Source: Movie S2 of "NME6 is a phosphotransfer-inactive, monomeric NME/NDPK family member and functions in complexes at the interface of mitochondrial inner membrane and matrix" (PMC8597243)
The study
The authors characterise NME6, a little-studied member of the nucleoside diphosphate kinase family, in human cell lines. They examine its isoforms, enzymatic activity, location in the cell, protein partners and effects on mitochondria.

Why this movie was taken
It is part of the live-cell localisation work. MDA-MB-231T human breast cancer cells were transiently transfected with NME6-186-GFP (the 186-amino-acid form fused to GFP, green) 24 h before filming, and stained with MitoTracker Deep Red (mitochondria, shown red) 20 min before filming. Confocal imaging at 37 °C; z-stacks of 10 planes were taken every 15 min for 24 h. Layout: top left, merge; bottom left, green alone; bottom right, red alone; top right, empty. The printed clock runs only from 0 to about 10.6 s, which does not match the stated timing and may be playback time. No scale is given.

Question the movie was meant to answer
Where in the living cell is the GFP-tagged NME6 relative to mitochondria, and does this change over the recording?

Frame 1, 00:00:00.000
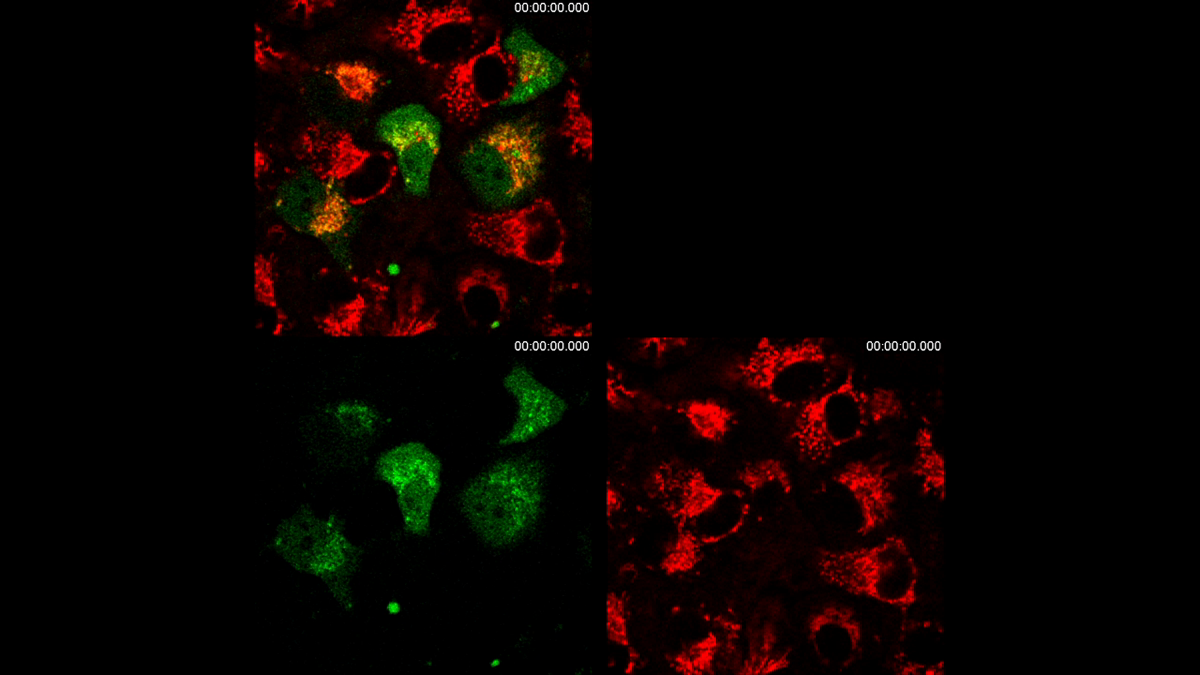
These human breast cancer cells make NME6-GFP from transfected DNA. Their ribosomes build it in the cytosol, and any mitochondrial pool must then be imported or bind to the outer surface. Family members typically pass phosphate between nucleotides, helping to balance the triphosphates used for RNA and DNA synthesis, although NME6's own activity is less certain. MitoTracker enters mitochondria according to their membrane potential, so it marks energised organelles. The experiment asks whether NME6 stays with them over time.

A day after transfection, about five cells express the fusion, while their neighbours show mitochondria alone and serve as internal controls. NME6-GFP is in two pools: a granular one overlapping the mitochondria massed beside the nucleus, and a diffuse one through cytosol and nucleus, sparing dark spots that are probably nucleoli. The balance differs between cells. The faintest expresser holds its GFP mostly over mitochondria, whereas the compact central cell is flooded with diffuse protein. Overexpression may be outpacing import, but cleaved GFP or a genuine extramitochondrial pool could look the same. MitoTracker is weaker in the two cells with the strongest diffuse signal, perhaps from lower potential or simply a different focal depth. Overlap at this resolution cannot separate matrix from surface.

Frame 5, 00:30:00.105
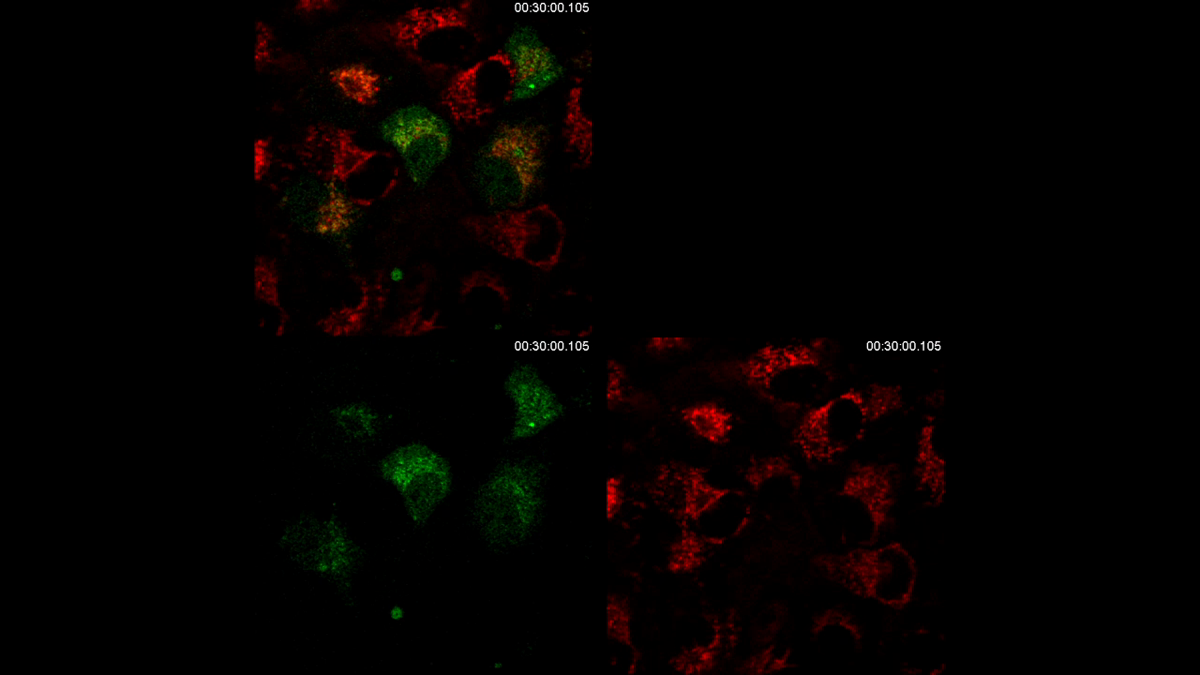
NME6-GFP keeps its two-pool arrangement over this half hour (the clock's steps match the stated 15 min sampling). The granular pool stays over the mitochondria beside the nucleus, and a weaker diffuse pool remains in cytosol and nucleus. Mitochondria stay clustered, so neither protein nor organelles relocate on a large scale.

MitoTracker drops by about a quarter, and then both signals roughly halve in the last 15 min, in expressing and non-expressing cells alike and in debris outside the cells. The structures in view hardly change, so a dip in illumination or detection, or a slight focus shift, is likelier than protein loss or NME6 depolarising its host's mitochondria. In the lower-left and central expressers the nuclear haze falls more than the perimitochondrial signal. In the central cell this starts before the dip, so some soluble protein is perhaps already leaving, although dim haze also drops below the display's dark limit first.

The upper-right expresser draws in its lower tip, showing ordinary cell motility. It also carries a bright GFP spot with little MitoTracker, and the large right-hand expresser keeps a small GFP ring among its mitochondria. These are possibly aggregates or vesicles handling excess fusion protein, though no marker here identifies them.

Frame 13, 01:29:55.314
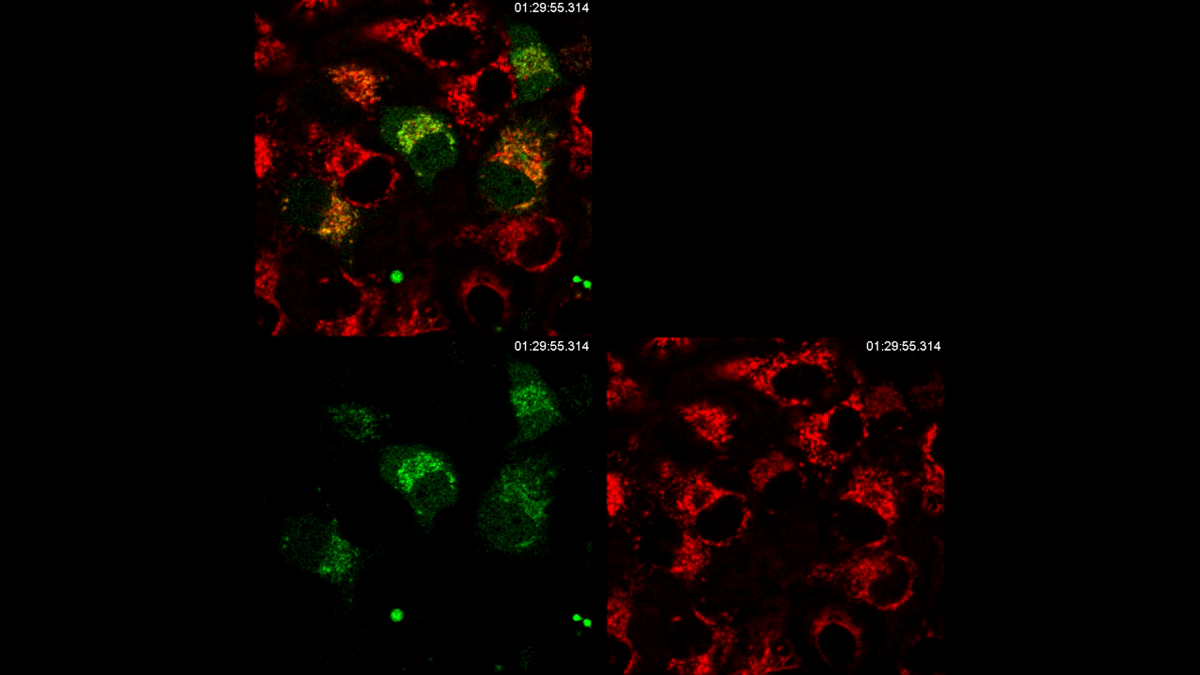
Soluble NME6-GFP is draining away in three expressers while their mitochondrial pool holds. Between 0.75 and 1.5 h, nuclear haze falls by about 40% in the central cell, half in the upper-right cell and two-thirds in the lower-left cell, yet the brightest GFP over their mitochondria changes by less than 10%. The large right-hand expresser's nuclear haze barely changes. Bleaching would dim both pools, so degradation of unimported protein, or import as synthesis slows, is likelier.

In the large right-hand expresser, a mitochondrial strand curving under the nucleus carries GFP along its length. A protein merely filling cytoplasm would not trace such a strand, so NME6 is probably inside or attached to the organelle.

Both signals rebound within one sampling in expressers, non-expressers and floating debris, so the earlier dip was mostly an imaging change. Yet MitoTracker in the central and upper-right expressers stays dimmer than in their neighbours, which makes focus a weaker explanation and lower potential or dye uptake likelier.

The upper-right cell's bright GFP spot is no longer visible; it may have dispersed or left the plane.

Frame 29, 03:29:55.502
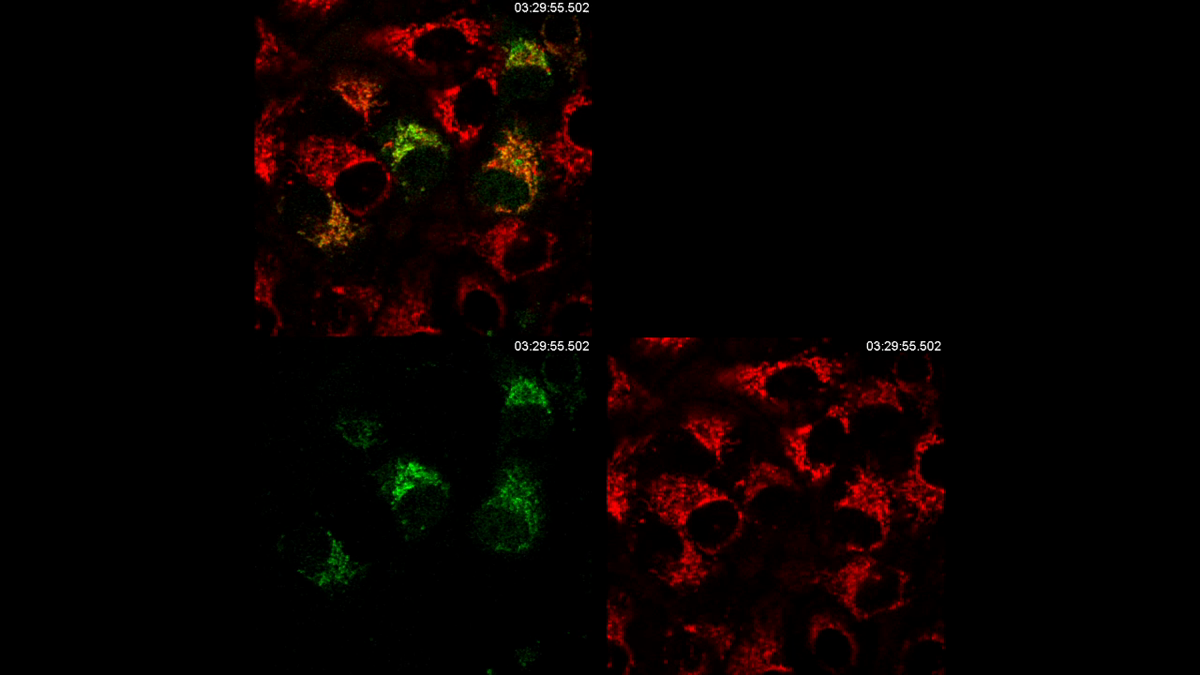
NME6-GFP is losing its diffuse pool while its mitochondrial pool holds, so the protein looks increasingly confined to the organelle. The upper-right expresser shows this best: haze filled its cytosol and nucleus two hours ago, then thinned gradually about sixfold, leaving a dark nucleus under a bright, MitoTracker-positive cap. The central cell's nuclear haze drops about threefold, and its GFP now follows fine mitochondrial strands. The large right-hand expresser keeps clear nuclear haze, so the shift differs between cells.

Uniform bleaching should dim both pools. A focus change could contribute, but the planes still cut through nuclei that have lost signal. Probably new synthesis from the transfected DNA is slowing, so import catches up or unimported protein is degraded, while mitochondrial protein persists. GFP over the upper-right cell's mitochondria stays level as the haze around it disappears, so the mitochondria's own share perhaps rose a little; that fits some import but leaves degradation open.

That cell's MitoTracker strengthens slightly, weakening my suggestion that its mitochondria had lower potential; the central cell stays dim. Beside it at the upper edge, a sixth, faint expresser has become clear, with weak GFP following its mitochondria.

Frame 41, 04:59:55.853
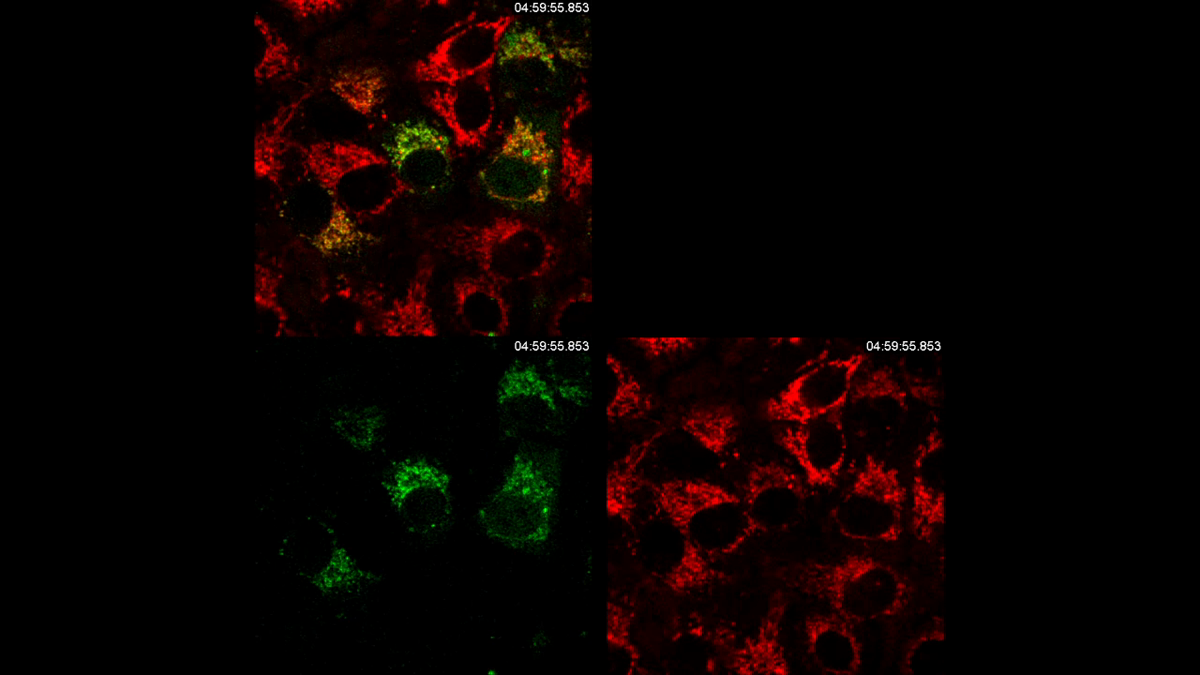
NME6-GFP keeps retreating from cytosol and nucleus in the central cell. Its nucleus, faintly filled at 3.5 h, is now nearly empty, while GFP marks the mitochondrial cap and small mitochondria encircling the nucleus. MitoTracker shows the same ring emerging over several samplings, so the organelles probably spread around the nucleus and carried NME6 with them, though a plane closer to mid-nucleus could also reveal the ring.

The large right-hand expresser weakens the idea of a uniform shift: its nuclear and cytosolic haze persists, reaching beyond the mitochondria. It probably still makes NME6 faster than it imports or degrades it. It also has compact GFP spots with little MitoTracker, consistent with the possible aggregates or vesicles noted earlier.

A non-expressing cell near the top draws in its pointed end within about 15 min, and its mitochondria gather on that side of the nucleus. This remodelling therefore does not require NME6-GFP.

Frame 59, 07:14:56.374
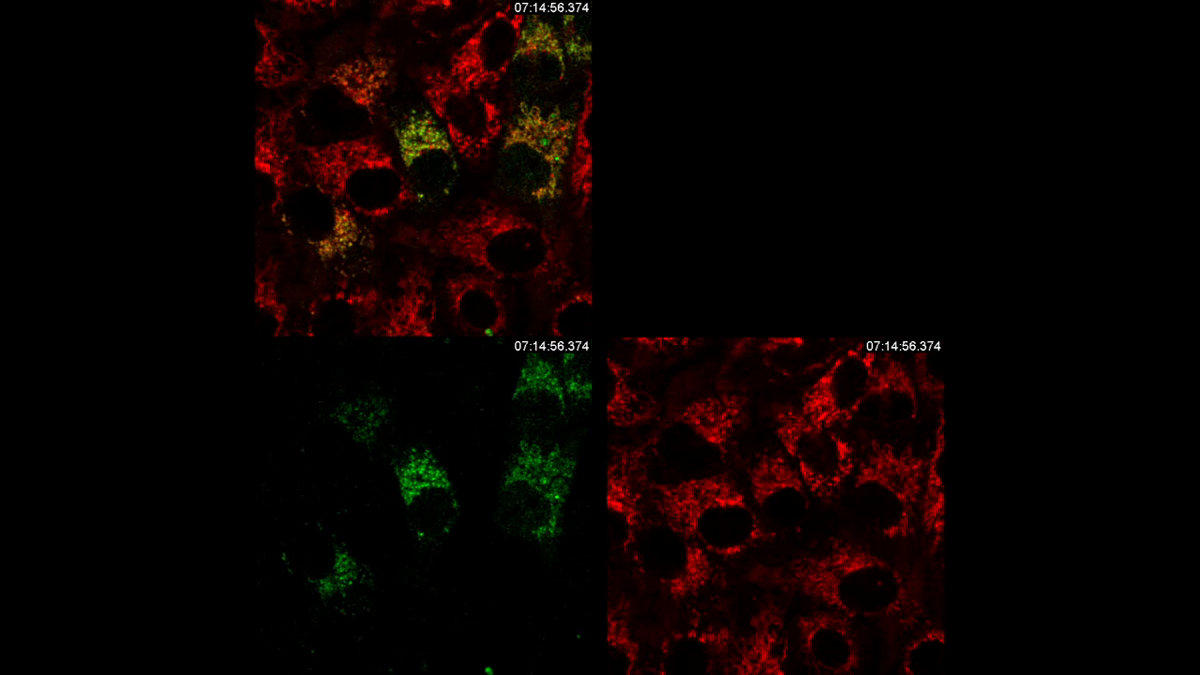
NME6-GFP now retreats to mitochondria in the large right-hand expresser too. Its nuclear and cytosolic haze lingers through most of this interval, then falls to a faint remnant, while GFP-bearing mitochondria spread over a broader area above and beside the nucleus. This cell, the exception at 5 h, therefore looks delayed rather than different. At 0 h its nuclear haze was weaker than that of the central and upper-right cells, so it did not start with more unimported protein; longer synthesis or slower import or degradation probably explains the delay. Its compact GFP spots persist with little MitoTracker, so they are stable over hours and did not clear with the soluble pool.

The central cell's mitochondria concentrate into a dense cap and their ring around the nucleus thins, with GFP following both changes. The ring was thus transient, or partly a matter of focal plane. This cap's MitoTracker brightens while the two bright non-expressers above it dim, narrowing the gap. That further weakens the idea that NME6-GFP lowers membrane potential, although retained dye reports potential only loosely this long after staining.

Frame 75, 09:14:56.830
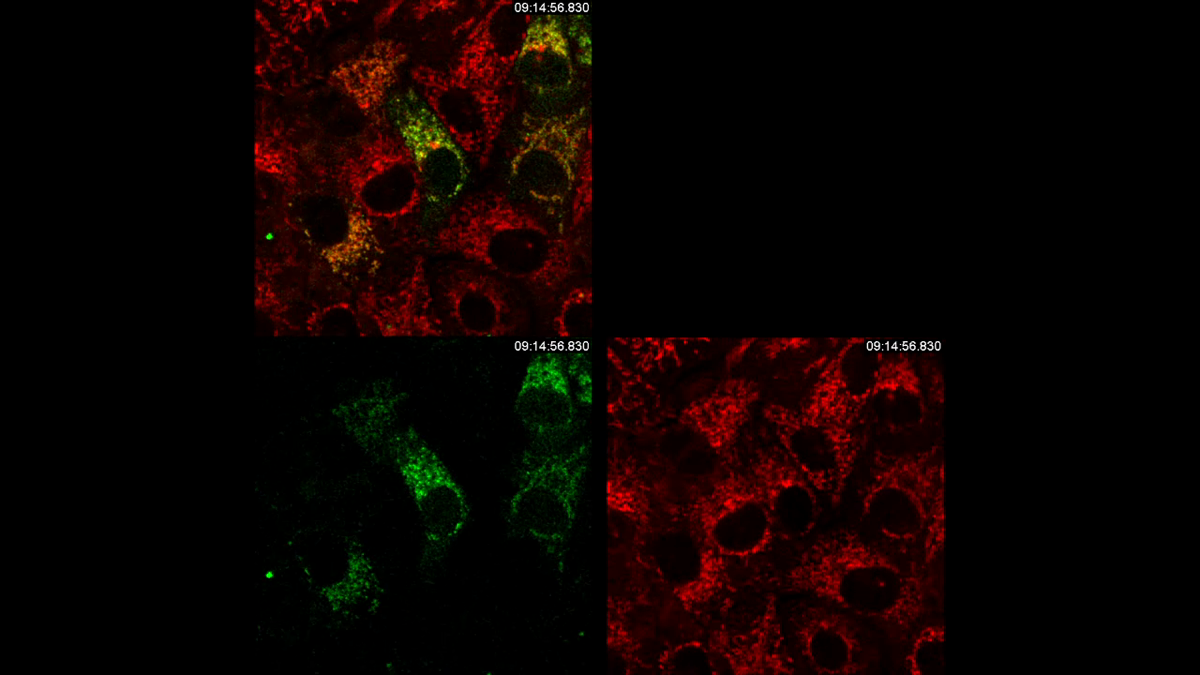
Soluble NME6-GFP is starting to return in the central and upper-right expressers, while elsewhere the protein keeps travelling with mitochondria. Their nuclei, nearly empty at 7.25 h, refill faintly, and haze shows in the central cell's tapering ends. The large right-hand cell's nucleus keeps emptying and the lower-left cell's stays dark, so raised background is an unlikely cause; slightly faster synthesis or slower import probably is.

In the large right-hand expresser, the broad mitochondrial mass opens into separate strands, and a partial ring forms around the nucleus; GFP and MitoTracker trace both. The ring comes and goes and the central cell's ring returns too, so part of this is probably focal plane. Even so, matching the organelle's shape this closely strengthens the case for NME6 inside or attached to mitochondria. This cell's compact GFP spots dwindle to dim specks; they dispersed, were degraded or left the plane.

The central cell lengthens and its mitochondrial cap stretches with it, GFP included, probably as the cell moves and carries mitochondria along microtubules. The upper-right cell's cap brightens about equally in both signals, so concentrated mitochondria or better focus explains it as well as further import does.

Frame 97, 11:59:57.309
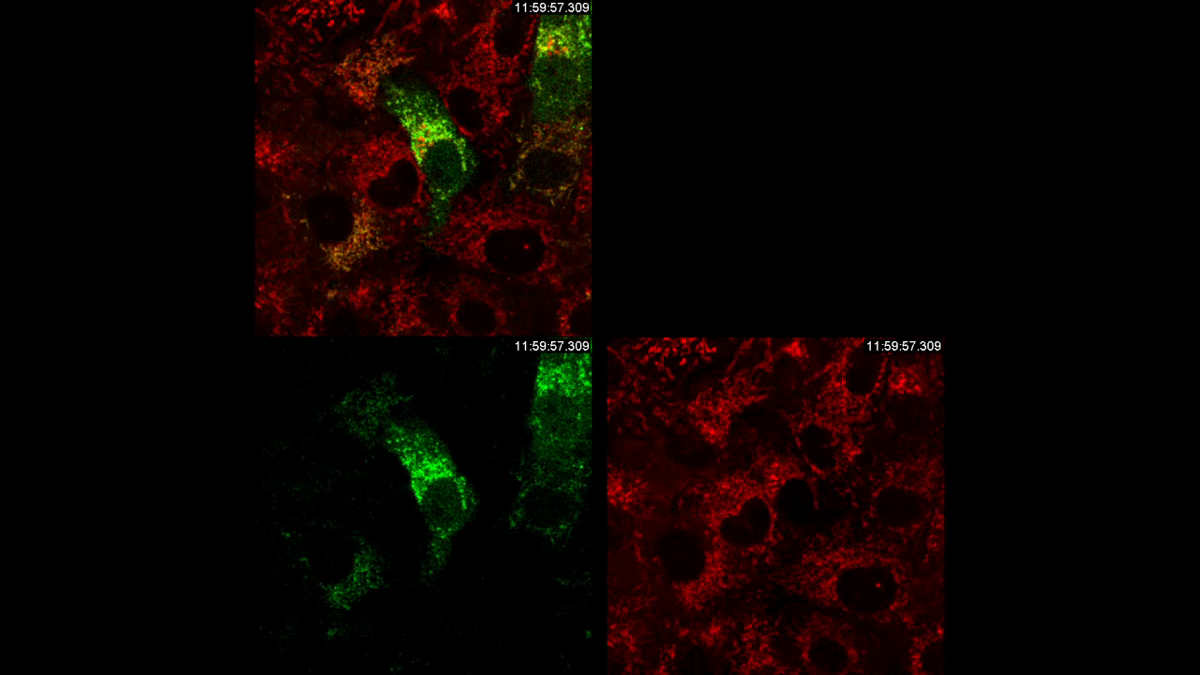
NME6-GFP is now building up clearly outside mitochondria in the central and upper-right cells: nuclear haze about triples in both while the lower-left cell's nucleus stays empty. In the central cell, GFP also brightens steadily over the mitochondrial cap, and haze fills the lower tail. In the upper-right expresser, haze grows until it fills the nucleus and cytosol down to the large right-hand cell, and the sixth expresser at the field edge beside it brightens as well. The faint upper-left and lower-left expressers stay mostly mitochondrial without brightening, so a general detector change is unlikely.

My earlier idea that slowing synthesis let import catch up cannot hold throughout for these cells. Synthesis probably outpaces import again, or import has weakened, though cell thickening or a focus shift could contribute. MitoTracker fades in both, which would fit lower potential and poorer import, but it also dims in non-expressers, so dye loss or focus remains plausible.

Compact GFP spots reappear among the large right-hand cell's mitochondria, so the earlier ones had perhaps only left the plane.

The non-expresser beside the central cell gradually develops a notched nucleus, perhaps from cytoskeletal or neighbour pressure; this deformation does not require NME6-GFP in that cell.

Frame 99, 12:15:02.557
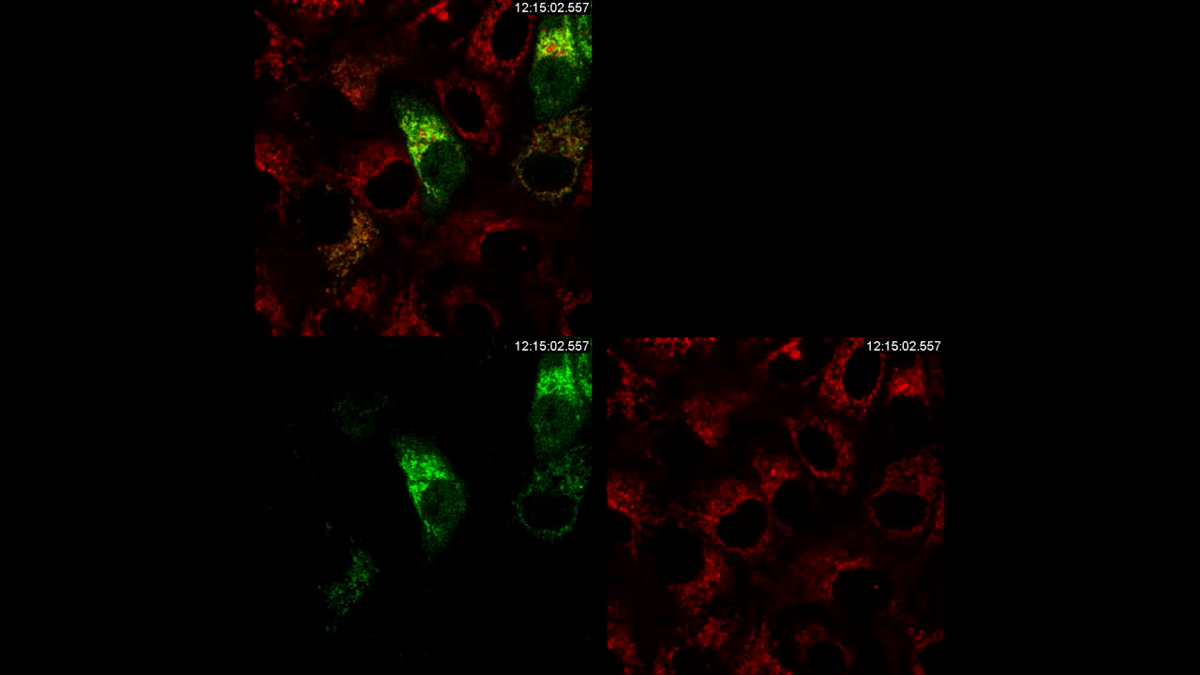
NME6-GFP probably did not relocate in this 15 min; the confocal plane now cuts the same cells at a different height. Expressing and non-expressing cells alike lose their peripheral mitochondrial strands in one sampling, while rings around several nuclei sharpen. Thin cell margins would drop out like this if the plane moved up into the thicker cell centres. The clock's step is also about 5 s longer than usual, perhaps from a pause or refocus. The central cell's missing tail and the upper-left expresser's dimmer GFP therefore need not mean retraction or protein loss.

The change still tests the two pools. The central cell's nuclear haze is unchanged and the upper-right cell's falls by only about a fifth, so focus alone is a less likely source of their soluble NME6-GFP. The large right-hand cell has a nearly empty nucleus ringed by GFP and MitoTracker together, as expected for mitochondrial protein.

The neighbouring non-expresser's nucleus keeps a shallower dent on the same side, so the notch is a real, local indentation whose apparent depth depends on the plane.

